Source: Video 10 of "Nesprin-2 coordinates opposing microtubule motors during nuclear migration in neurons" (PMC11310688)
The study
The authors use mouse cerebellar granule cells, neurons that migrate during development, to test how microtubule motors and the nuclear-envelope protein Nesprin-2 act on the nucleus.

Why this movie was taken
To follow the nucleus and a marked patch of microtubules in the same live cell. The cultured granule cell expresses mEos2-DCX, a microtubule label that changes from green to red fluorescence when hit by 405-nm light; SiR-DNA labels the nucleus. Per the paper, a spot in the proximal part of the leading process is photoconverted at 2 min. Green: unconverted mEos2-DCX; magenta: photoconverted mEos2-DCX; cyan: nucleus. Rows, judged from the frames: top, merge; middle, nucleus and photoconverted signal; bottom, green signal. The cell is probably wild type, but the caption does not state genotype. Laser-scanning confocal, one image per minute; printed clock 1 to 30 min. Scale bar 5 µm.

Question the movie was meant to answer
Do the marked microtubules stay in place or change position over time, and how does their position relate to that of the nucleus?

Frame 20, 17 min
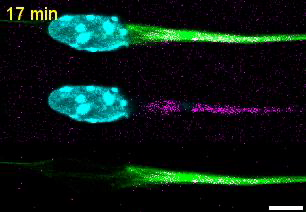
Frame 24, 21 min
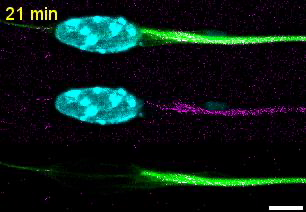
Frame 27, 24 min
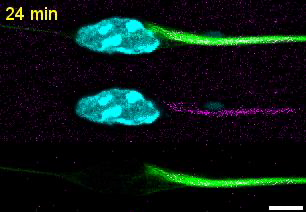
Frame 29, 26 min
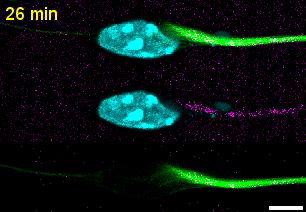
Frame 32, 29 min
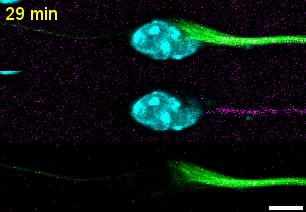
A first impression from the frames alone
A small SiR-DNA spot may pinch off the nuclear front and travel up the process. Seen: a corner forms at the nuclear front at 17 min. A faint spot sits just ahead of that corner at 18-21 min and is not resolved at 22-24 min. One or more small spots then appear about 1.5 µm ahead of the nucleus at 25 min, about 5 µm farther at 26 min, and about 4-5 µm farther at 27 min, and stay roughly there to 30 min, all on the same side of the bundle. Inference: the notes treat the corner, spot and runner separately, but they could be one sequence in which local pulling draws out a chromatin-bearing or envelope-derived fragment that motors then carry forward. Two successive steps of similar size look directed. An unrelated dye-holding lysosome or mitochondrial DNA is the simpler alternative, and the 22-24 min break prevents a firm link.

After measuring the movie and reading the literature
Moving dye spots ahead of the nucleus
In one filmed migrating neuron, small far-red spots appear just in front of the nucleus and probably move several micrometres along the leading process, but nothing shows that they broke off the nucleus, and dye-holding organelles are the likelier, though untested, explanation.

First, what could not be tested. This is one cell in one movie, with one image per minute and no marker for chromatin, envelope, lysosomes or mitochondria. Where the spots come from and what they are therefore remain open.

The spots themselves are seen. A migrating granule neuron pulls its nucleus into a leading process packed with microtubules. In the row without green DCX, a compact far-red spot lies within about 1 µm of the lower nuclear edge at 18-21 min. None is resolved at 22-24 min, and a doublet appears at 25 min. One spot is 5.0 µm ahead at 26 min and two are 8.4 and 10.6 µm ahead at 27 min; they then stay near that place. The detector found nothing away from the process in 30 frames, and recovered 10-12 of 12 bright artificial spots 1.0-1.5 µm ahead from 7 min on. It did not test dim or edge-hugging spots, so an object at or over the nucleus during the gap is not excluded. Two steps of about 5 µm per minute look like transport, if the spots are the same ones.

Some evidence favours the first reader. The nuclear corner at 17 min is the sharpest between 14 and 24 min, the first spot then lies near it, and the spots are of similar brightness before and after the gap. Other evidence does not. Corners as sharp or sharper occur at other times, no neck is resolved, and a spot-like signal is already ahead of the nucleus at 4 min. Diffuse far-red material is there before the laser pulse, and a larger dim body is first seen already detached at 16 min.

No other movie opened uses the dye (0 of 3). In Fig. 7 stills, 1 of 2 other stained cells has small spots near the nucleus and later one in the process. That cell expresses dominant-negative KASH, so nesprin-driven pulling is a poor explanation there; but neighbouring nuclei touch it, and budding by other means is untouched. The Nesprin-2 mutant stills show no travelling spot.

I favour dye-holding organelles at about 60%, by inference. The dye's reported specificity argues against it. A single mitochondrial nucleoid seems too dim for the measured 0.15-0.6% of nuclear signal, on rough display values.

The paper does not mention the spots. The nearest paper opened describes chromatin herniation in migrating cerebral neurons by electron microscopy; only forward travel would be new, and only if these spots hold chromatin. Histone, envelope and lysosome labels at seconds resolution would decide.

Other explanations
1. Chromatin or envelope fragment drawn off the nuclear front and transported: about 12%. For: the proximity, mild corner and similar brightness just listed. Against: no resolved neck, 3-frame gap, more than one spot, spot-like signal at 4 min. The Fig. 7D spots speak only against nesprin-dependent pulling, not against budding by other means, and come from one cell with neighbouring nuclei in contact. Loss of 0.5% from the nucleus could not be measured.
2. Mitochondrion or its DNA: about 10%. One nucleoid holds a few 16-kb copies against about 5 Gb in the nucleus (established knowledge), so DNA-proportional staining predicts about 0.001% or less; measured 0.15-0.6% is far above this, but display contrast is unknown and the section may miss part of the nucleus. Non-DNA dye uptake is not excluded.
3. Debris or foreign DNA on or in the cell: about 15%. For: reaggregate culture; a static dim body beside the process in Fig. 7C. Against: two forward steps of about 5 µm beside the bundle.
4. Noise, codec or focus: about 3%. Against: present in merge and middle rows, 0 detections elsewhere in 30 frames. Nuclear tilt or focus may explain the blurred front at 25-30 min.

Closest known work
Nearest opened: PMC12341634 (passages), chromatin herniation from nuclei of migrating mouse cerebral neurons, 0.02-1.63 µm3; same idea, but electron microscopy with altered cannabinoid signalling and no transport. Left as new, if the spots were chromatin: live forward travel in a granule cell; that is unproven.
PMC3206950 (passages): live interphase nuclear budding in COLO 320DM tumour cells with a chromatin stalk and bleb; neither is resolved here.
PMC4289176 (passages): organelles (Golgi, cilium, centrosome) move ahead of the nucleus in granule neurons; no dye-filled bodies in the passages read.
PMC4600740 (passages): the dye, high nuclear specificity.
Abstract only: PMC7478960, nucleoid transport by KIF5B; PMC9971051, nuclear budding vesicles to lysosomes.

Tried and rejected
Noise: rejected. Corner as a distinctive precursor: weakened, not excluded; it is a mild local high only. Resolved neck: not found. Single nucleoid by brightness: disfavoured, rough. V1 and V3 as repeats: dropped, nuclear label is DsRed-NLS, so their peak counts are not used. Photoconversion damage as cause: not tested; diffuse far-red material was ahead of the nucleus before the pulse, but it may not be the same thing as the spots.

